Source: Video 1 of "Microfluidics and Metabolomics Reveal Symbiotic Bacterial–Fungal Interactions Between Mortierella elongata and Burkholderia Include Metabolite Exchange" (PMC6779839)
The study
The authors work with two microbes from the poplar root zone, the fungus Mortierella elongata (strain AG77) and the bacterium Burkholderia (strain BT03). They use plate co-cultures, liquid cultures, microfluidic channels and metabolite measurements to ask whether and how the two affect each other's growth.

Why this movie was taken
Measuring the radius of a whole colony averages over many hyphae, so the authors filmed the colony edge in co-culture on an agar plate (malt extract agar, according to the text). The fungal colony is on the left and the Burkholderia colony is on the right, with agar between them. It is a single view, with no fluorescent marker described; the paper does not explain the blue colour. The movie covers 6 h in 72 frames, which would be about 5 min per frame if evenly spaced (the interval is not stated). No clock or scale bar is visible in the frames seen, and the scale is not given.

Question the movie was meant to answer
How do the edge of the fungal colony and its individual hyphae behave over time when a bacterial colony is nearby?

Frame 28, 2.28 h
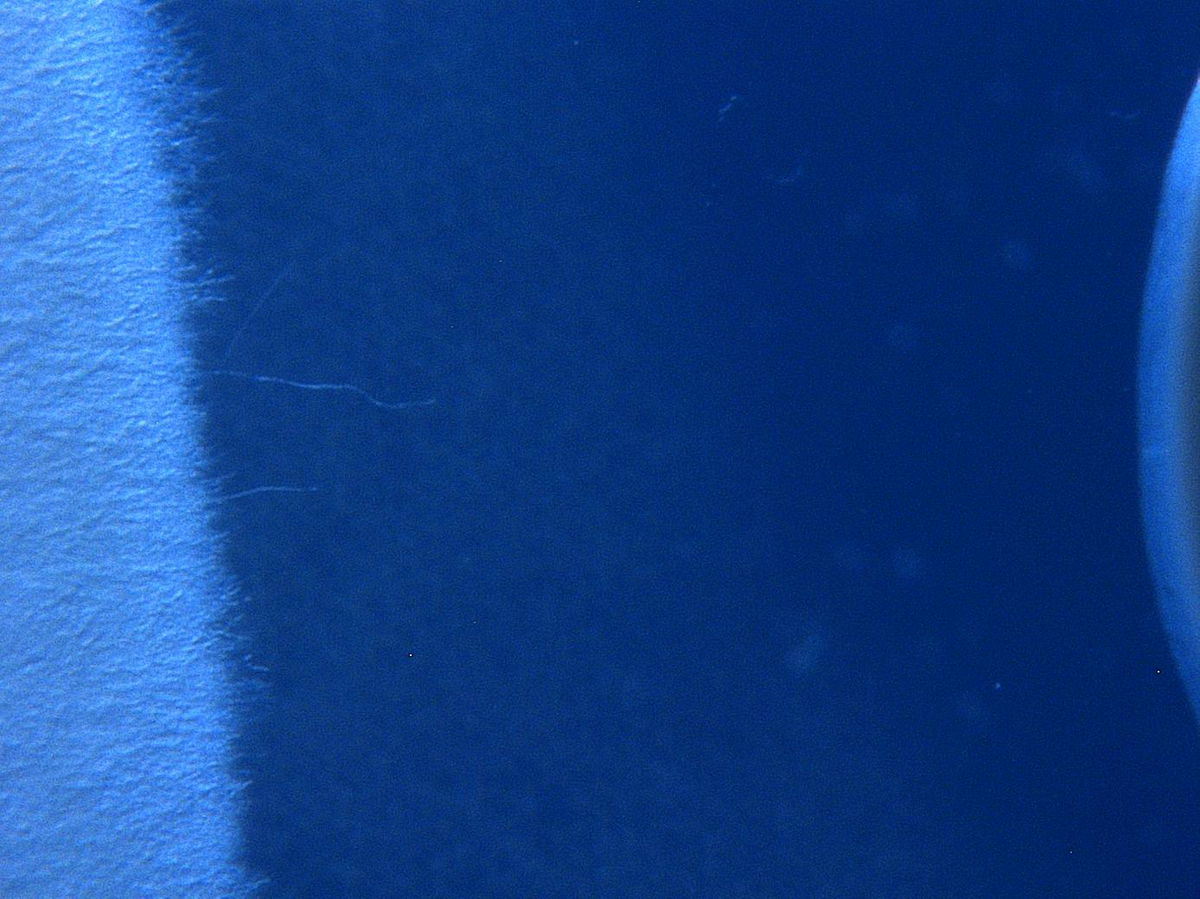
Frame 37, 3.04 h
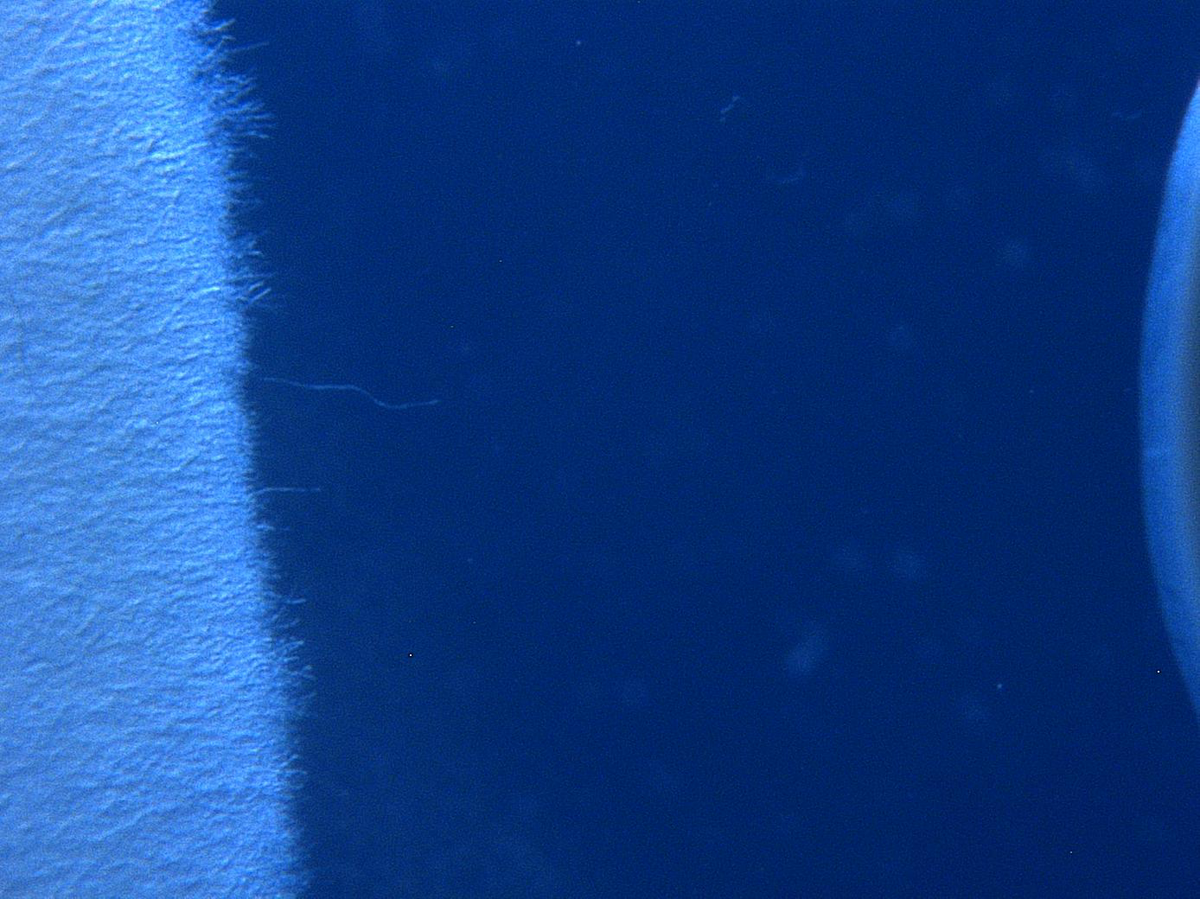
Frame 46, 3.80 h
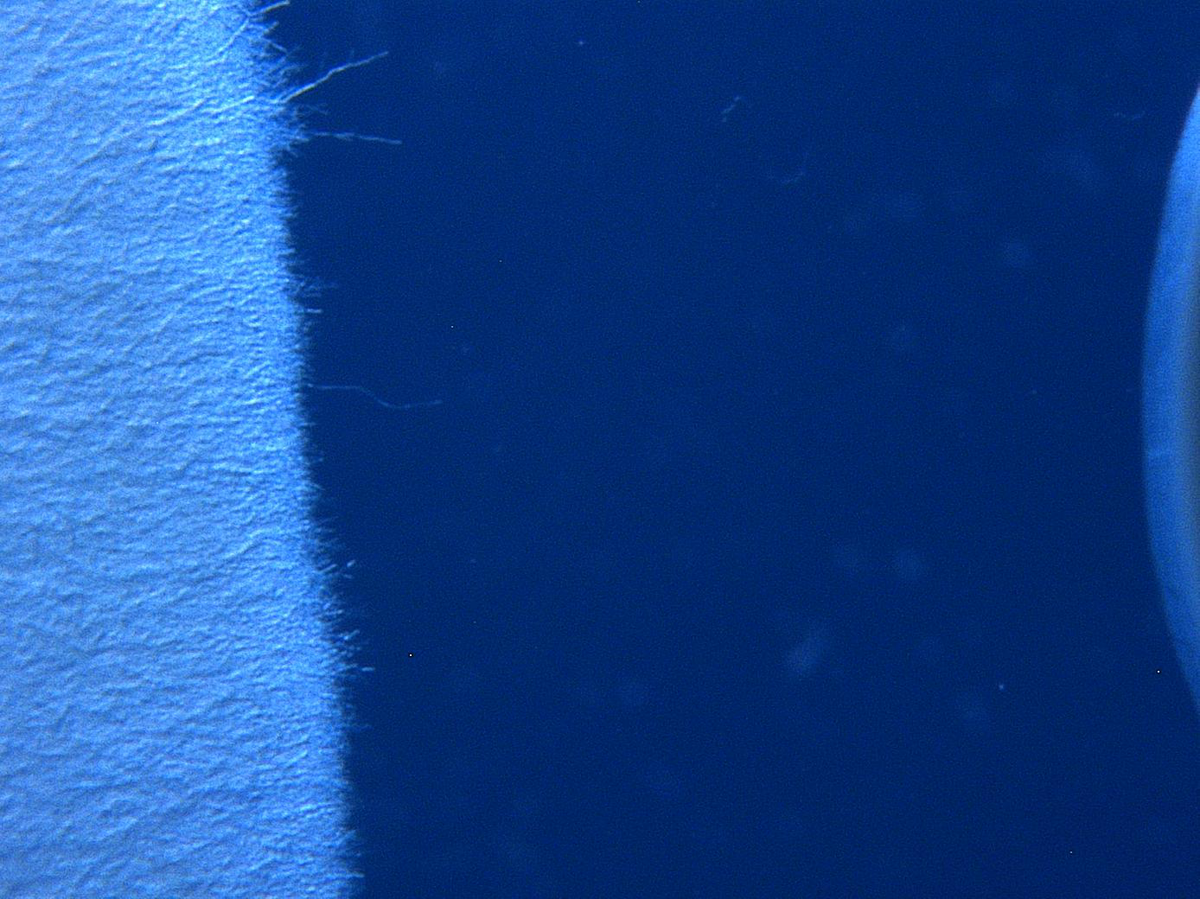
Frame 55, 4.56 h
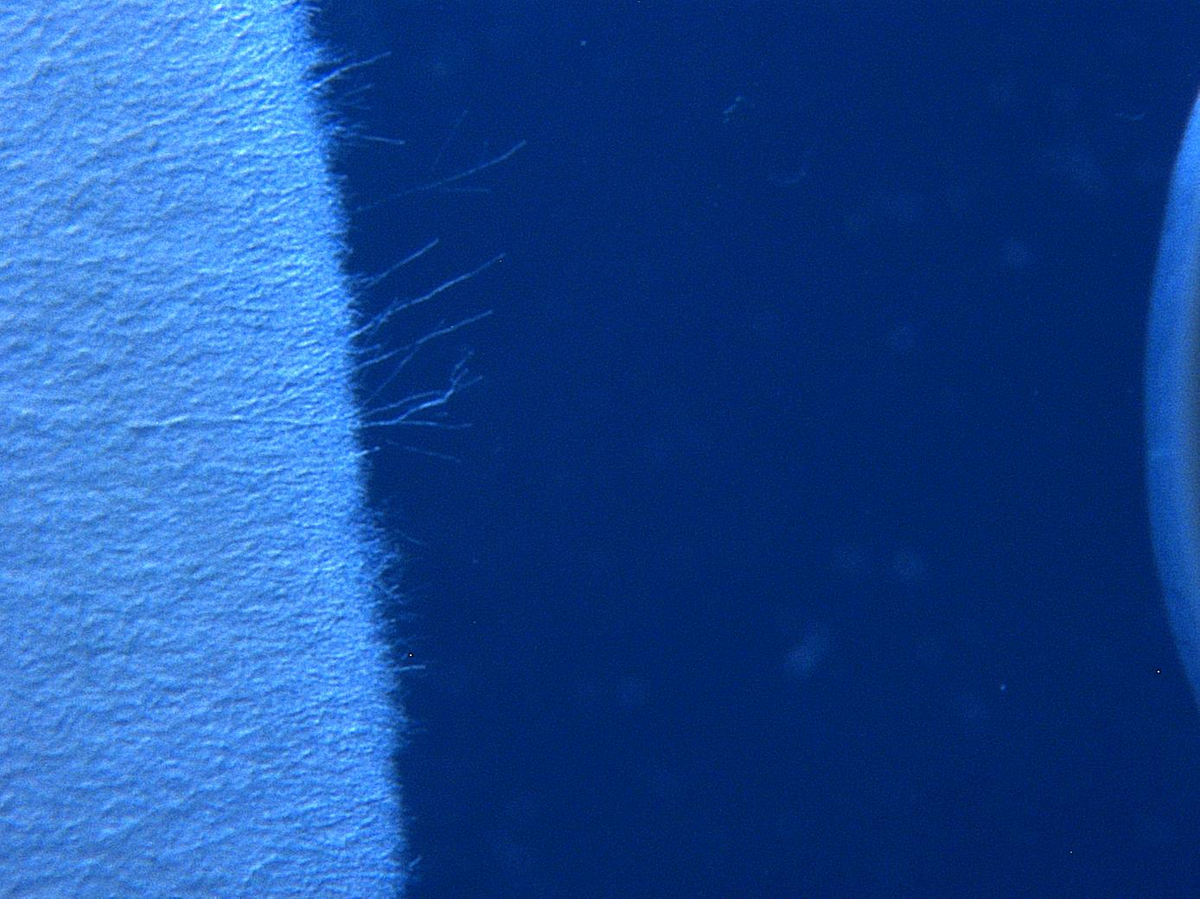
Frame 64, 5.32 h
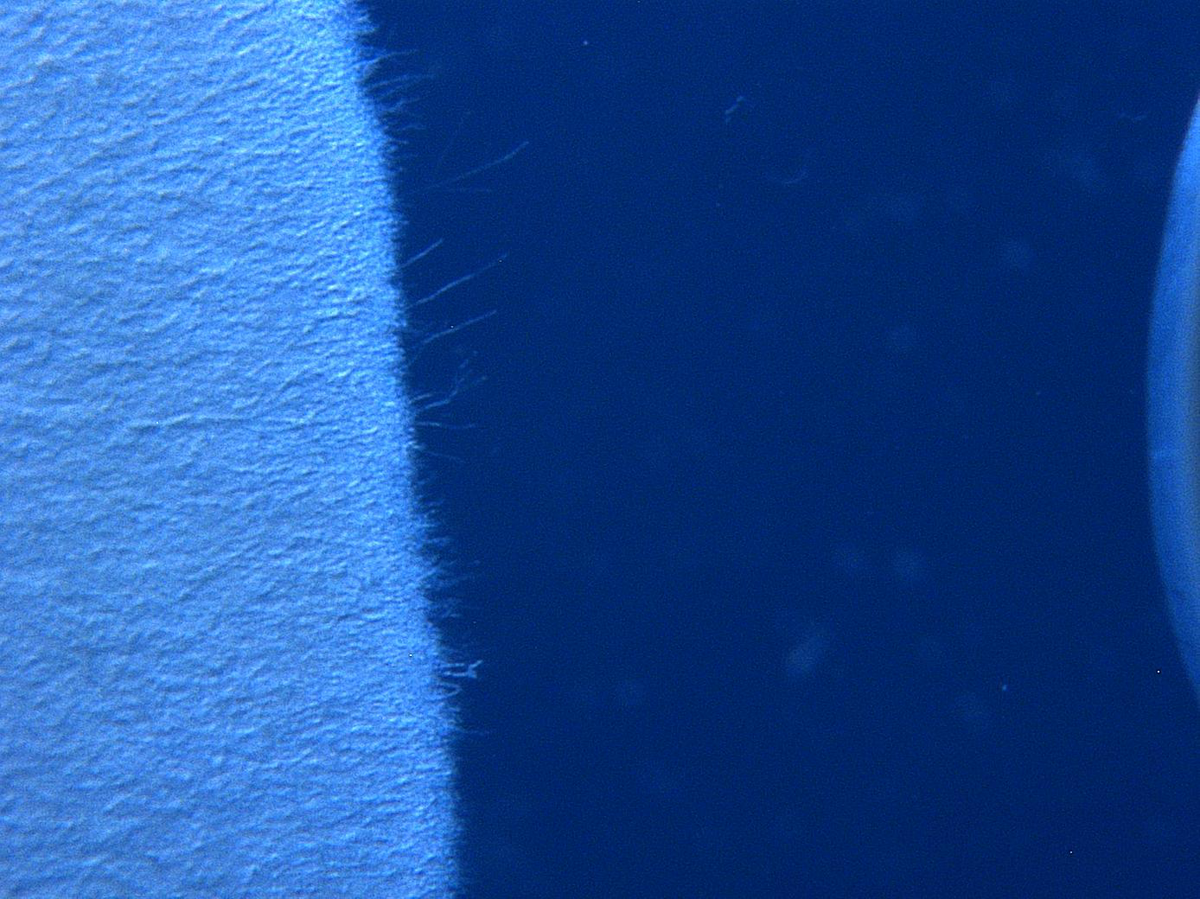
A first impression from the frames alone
Long, already branched hyphae appear ahead of the margin within single frame intervals, then stop. Seen: filaments reaching about a seventh to more than a quarter of the remaining gap appear complete in one step (about 5 min) at 1.94, 2.20, 3.72, 4.06, 4.39, 5.41, 5.58 and 5.83 h. Several carry side branches on arrival. Followed tips then stay put until the mat covers them. Steady tip growth would need more than ten to about forty times the front's speed, starting and stopping at once. Inference: aerial hyphae that grew above the focal plane fell onto the agar. If so, a colony can place living or dying hyphae far ahead of its growing front mechanically, and the reach of the 'longest hypha' would overstate growth. A very brief growth burst, or hyphae surfacing from the agar along their whole length, is not formally excluded.

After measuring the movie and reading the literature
Fungal 'growth bursts' look like falling threads
In one film cited as showing fungal threads speeding up near bacteria, long threads appeared whole between frames about five minutes apart at all eight times checked, and none of ten tips followed grew afterwards, so they probably grew in the air, unseen, and fell onto the agar.

First, what is missing: nobody filmed these hyphae in the air. The conclusion rests on how they arrive, and on one film of one colony with no bacteria-free control.

A Mortierella colony creeps toward a Burkholderia colony, its margin advancing steadily at 5.76 pixels per roughly five-minute interval. From 1.94 h, long filaments appear ahead of it. Did they grow there?

The observation holds. An automatic search recovered 8 of 8 listed times. Ten measured tips lie 97-239 pixels ahead of the margin on arrival, equal to 17-41 intervals of margin growth. On 10 of 10 final paths the five preceding frames hold essentially no signal. At 5 of 8 times the filament arrives branched or forked. None of 10 followed tips shows resolvable growth later: one moved 5 pixels in 22 frames, an agar speck beside it 6, while the front advanced about 127. A steady front and sub-pixel agar shifts rule out splices and stage jumps.

One test separates falling from growing. A hypha growing from the edge should be new only ahead of the edge. At 4 of 4 times examined, the filament also appears over the colony behind the margin, for about 340 pixels in all at frame 53. Colony texture at the root changed sharply in that one interval at 2 of 3 roots measured (0.23 and 0.20, against 0.07-0.14); the third was not specific. This also argues against surfacing from the agar, although frames 24 and 27 have no such test and arrived in haze. A shallow liquid channel without air showed no sudden hyphae in 18 frames viewed, a weak control.

The best reading is that aerial hyphae, grown and branched above the focal plane, came down onto the agar (about 88%). Growth would need very roughly 85-210 micrometres per minute, using the paper's radial rate as scale.

The source paper cites this movie as showing hyphae that 'rapidly increased their growth rates' just before contact, and infers signalling. It does not say which hyphae; these are the conspicuous candidates. Contact is about ten hours away at the front's own speed. The paper's radial and channel growth data are unaffected.

The falls begin as a haze clears. Full-contrast filaments pasted into earlier frames were detected, faint ones often not. Drying or colony age could be the trigger. Survival of landed hyphae is unknown. Arching stolons of related fungi are the nearest known kind; ten searches found no report of falls mistaken for growth. Side-view filming every few seconds, with and without bacteria, would decide it.

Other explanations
1. Tip-growth bursts (the paper's reading), about 4%. Taking the paper's 7.29 mm/day as scale (about 4.5 um/px, assumed), 97-239 px is about 0.4-1.1 mm, at least about 85-210 um/min. Video_2 tips move about 5 um/min if it spans 60 min as captioned (about 0.9 if frames were one minute apart, as Methods says). N. crassa in microchannels: 200-245 um/h. Bursts would also have to branch, appear behind the margin, and start and stop in one interval.
2. Surfacing from the agar along the whole length, or wetting/lighting revealing existing hyphae, about 6%. Against: zero prior signal; filaments over the mat at 4 of 4 examined times. For: not excluded at 24 and 27, which arrived in haze and show no stretch over the mat; agar brightness rose 1.2 grey levels at frame 45, though not at 49, 53 or 70.
3. Missing frames, splice, stage jump or refocus, about 1%. Against: uniform front; agar shifts at most 0.2 px in frames 39-72.
4. Lid objects or debris, about 1%. Against: rooted in the colony where the root is in view, drift with agar, overgrown by the mat.
Trigger: first events (24, 27) coincide with clearing of a haze (right-side brightness about 47 to 37.6, frames 12-28). Drying is possible; colony age fits equally; one film.

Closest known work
Nearest, opened: PMC6779839 (source). Same movie, same hyphae probably; it reads them as faster growth. New here: measurements showing whole arrival, presence over the mat and no later growth.
PMC9905594 (opened, passages): Mortierellaceae with Pseudomonas; aerial mycelium varies in co-culture, radial rates ignore height; no time-lapse, no falling.
PMC11684722 (opened, passages): Linnemannia elongata in microchannels; penetration rates, 'peer movement'; no falling in the passages read.
PMC4364911 (opened, passages): model of aerial reproductive hyphae; Rhizopus reaching mm heights makes long aerial hyphae plausible; nothing on hyphal collapse in the passages read.
PMC8092280 (opened, passages): hyphal speeds in microchannels, used as a speed check. PMC8262946 (opened, passages): commentary on it.
PMC5081359 (abstract only): Lyophyllum hyphae hydrophobic in air, hydrophilic on wet media.
PMC13208221 (abstract only): Absidia stolons with rhizoids. Arching stolons that touch down are textbook Mucorales biology and the nearest known kind.

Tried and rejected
Splice, missing frames, stage jump: rejected.
Faint precursor or growing trace: none on 10 paths or in blurred differences. This also means no direct sign of hyphae in the air.
Tip creep as growth: matches a neighbouring speck; whole-strip drift correlation was inconsistent because static smudges dominate some strips.
Front acceleration: about 5% faster in the second half, no step at events.
Texture test: 2 of 3 roots clear, the frame-49 root not specific.
Haze hiding early events: rejected for full-contrast filaments only.
Haze clearing as trigger: timing only, not testable.
Video_2 front tracker failed (saturated); tip speed read from viewed frames, and caption (60 min) and Methods (one frame per minute) disagree on its time base.
Ten searches found no report of fallen hyphae taken for growth; older or non-open work could be missed.

